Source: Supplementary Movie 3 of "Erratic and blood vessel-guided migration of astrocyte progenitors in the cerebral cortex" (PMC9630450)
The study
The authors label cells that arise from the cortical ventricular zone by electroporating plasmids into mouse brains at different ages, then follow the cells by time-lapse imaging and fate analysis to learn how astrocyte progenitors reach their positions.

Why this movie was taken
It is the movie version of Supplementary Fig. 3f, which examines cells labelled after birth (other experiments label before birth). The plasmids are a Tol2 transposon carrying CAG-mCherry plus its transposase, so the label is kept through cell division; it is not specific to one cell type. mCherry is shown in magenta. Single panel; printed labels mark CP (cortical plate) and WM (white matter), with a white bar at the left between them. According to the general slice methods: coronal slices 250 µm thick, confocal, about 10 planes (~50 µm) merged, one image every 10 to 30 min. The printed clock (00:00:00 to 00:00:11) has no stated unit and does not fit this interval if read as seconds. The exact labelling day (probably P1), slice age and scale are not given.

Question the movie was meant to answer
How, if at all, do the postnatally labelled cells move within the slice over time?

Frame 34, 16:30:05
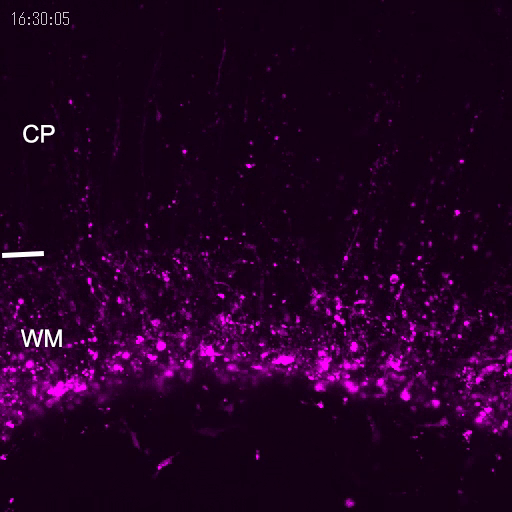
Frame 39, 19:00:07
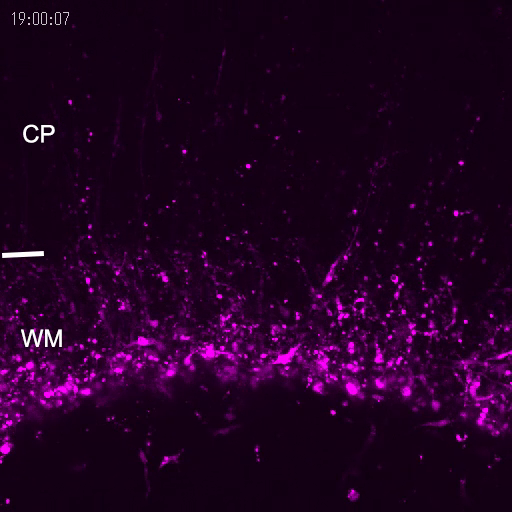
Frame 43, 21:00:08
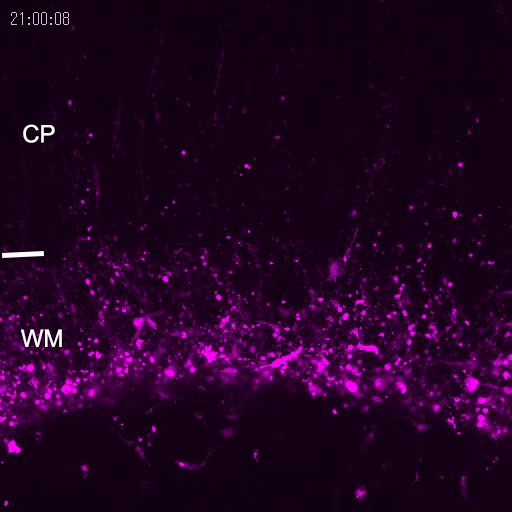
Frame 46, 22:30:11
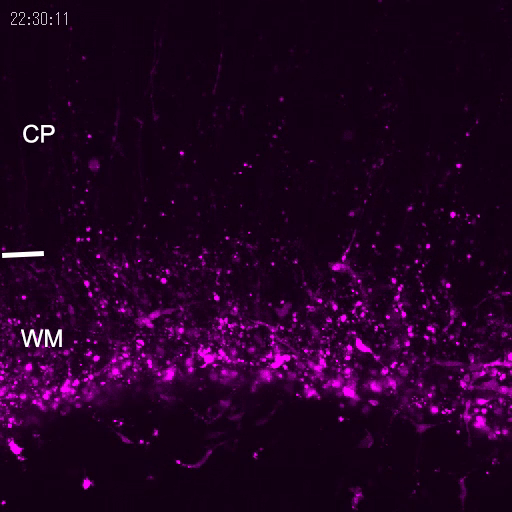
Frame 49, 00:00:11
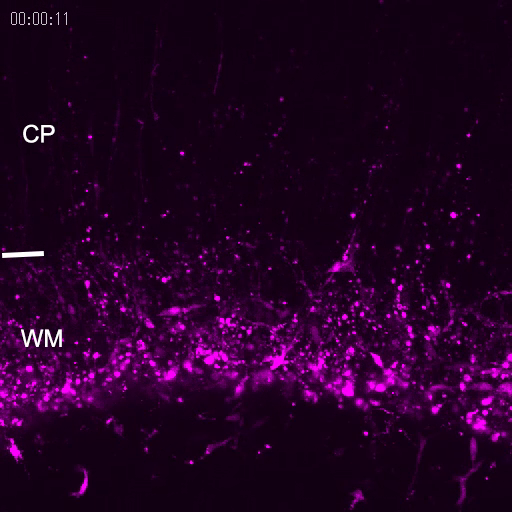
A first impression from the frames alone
A labelled cell migrates radially into the plate, rounds and probably divides there. The frames show a faint slender body moving outward past fixed spots, losing its leading process, becoming a smooth sphere at 22:30, then elongating radially into what look like two bodies. Established: newborn migrating neurons are postmitotic, whereas glial progenitors can divide in the cortex. Inference: this is a cycling glial progenitor that stops migrating to divide and places its daughters along the radial axis. It would be a small example of plate colonisation by migration followed by local division. CAG-mCherry does not identify the cell, and its crossing from white matter was not seen.

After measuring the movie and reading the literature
Migrating cell rounds up, probably divides in cortex
In a slice of newborn mouse cortex, one cell labelled just after birth climbs about 60 micrometres into the cortical plate, balls up for one 30-minute frame, and is followed by two slender bodies moving apart, which most likely (but not certainly) means it divided.

This is one cell, and its division is probable, not proven. There is no nuclear label or marker, the planes are merged and follow-up ends after 1.5 h. The one test of division I could run, equal daughters, went against it.

What is seen is solid. Late in this slice, labelled at P1 and imaged two days later, a dim slender cell climbs along a radial line in the lower cortical plate. Its brightest point moves 48 pixels pialward in 2.5 h, about 60 um by my scale estimate, past spots that stay still. At 22:30 the leading process is gone and the cell is a smooth disc. Thirty minutes later it is elongated again. Over the next hour a brighter body slides back towards the white matter while a fainter one advances outward past a fixed spot, leaving an empty gap. Total signal hardly changes.

Division explains this best. The authors' own annotated division in Movie 1, the one control inspected, shows the same order: processes, smooth sphere, two bodies with new processes. A dying cell would not regrow processes. The outer body also carries about twice the signal of the earlier leading process. The main rival is one cell that rounds, turns back and sheds a regrown process. It is helped by the brightness: the outer body has roughly a third of the inner one's signal, while the control daughters begin nearly equal. Loss of focus could cause this, but that is untested. That the cell is glial, and came from the white matter, is inference.

The source paper reports division for E15-labelled migrating cells (Fig. 1a) but says of P1-labelled cells only that they do not move extensively. Its figure of this movie draws paths only for cells traced beyond 5 h, and none here; this cell was followed for about 4 h. Its displacement fits within the plotted postnatal range, so the paper's average stands.

The wider conclusion is known. Clavreul and colleagues, labelling at P0-P1, found that postnatal progenitors scatter through the cortex, divide several times and form astrocytes. What is left is one live glimpse of how: climb, round up, and part along the radial axis. A faint second body rounds in the same frame but is too dim to count, and neither of two other movies opened is a postnatal slice. It is a modest new case of a known kind. Nuclear and membrane labels at 3-5 min in full z-stacks, with staining afterwards, would settle it.

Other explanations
1. One cell rounds, reverses direction and sheds a fragment of a regrown leading process (about 20%). For: the upper body is thin and has about a third of the lower's signal, unlike the near-equal control daughters; a thread links both in frames 47-48. Against: the leading process was gone in frame 46, and the upper body advances and exceeds the signal of the earlier process.
2. Two cells overlapping in the z projection (about 6%). For: merged planes. Against: strip signal near constant and no second body seen approaching.
3. Apoptotic rounding (about 1%). Against: processes re-extend within 30 min, no fragmentation.
4. Slice-wide disturbance at frame 46 (about 1%). For: a faint second body rounds in the same frame. Against: neighbouring processes and the bright cell at right unchanged, correlation ordinary.
5. On identity: slender migration alone suits a neuron; division would argue against it (established knowledge). A dividing neuroblast is not excluded.

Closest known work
Nearest: PMC6814723 (Clavreul 2019, passages opened): P0-P1 Tol2 labelling; postnatal ventricular progenitors scatter through all cortical layers, divide several times after electroporation, and form protoplasmic and pial astrocytes. Same conclusion from fixed tissue. Left as new: one live sequence of climb, round, separate.
PMC9630450 (source, opened): same form of division in E15-labelled erratic cells; here P1 label and radial path.
PMC3117849 (passages opened): neonatal SVZ Olig2+ glial progenitors migrate radially into white matter and cortex; no live division in the passages read.
PMC11717811 (passages opened): SVZ progenitors enter cortex in neonatal slices, no time-lapse; cites Kakita & Goldman 1999 (live imaging of neonatal SVZ cells), which I did not open and which may already show this.
PMC5290330 (abstract only): human neuroepithelial cells retract the process at mitosis and both daughters regrow one.
A remembered ID for a local-gliogenesis paper opened an unrelated paper and is not used.

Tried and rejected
Transient-blob detector in the plate: other hits inspected (486,228 f44; 242,163 f31; 230,88 f24; 479,108 f23) are small spots passing or merging. Faint second sphere at frame 46: peak 21 levels over background, 9 or less just before, no products traceable; not counted. Two bright specks inside the sphere as chromosomes or daughters: rejected, cytoplasmic label and compressed video. Slice-wide shock: rejected. Equal-daughter test: run and came out against division, so its probability was lowered from 80% to 72%.

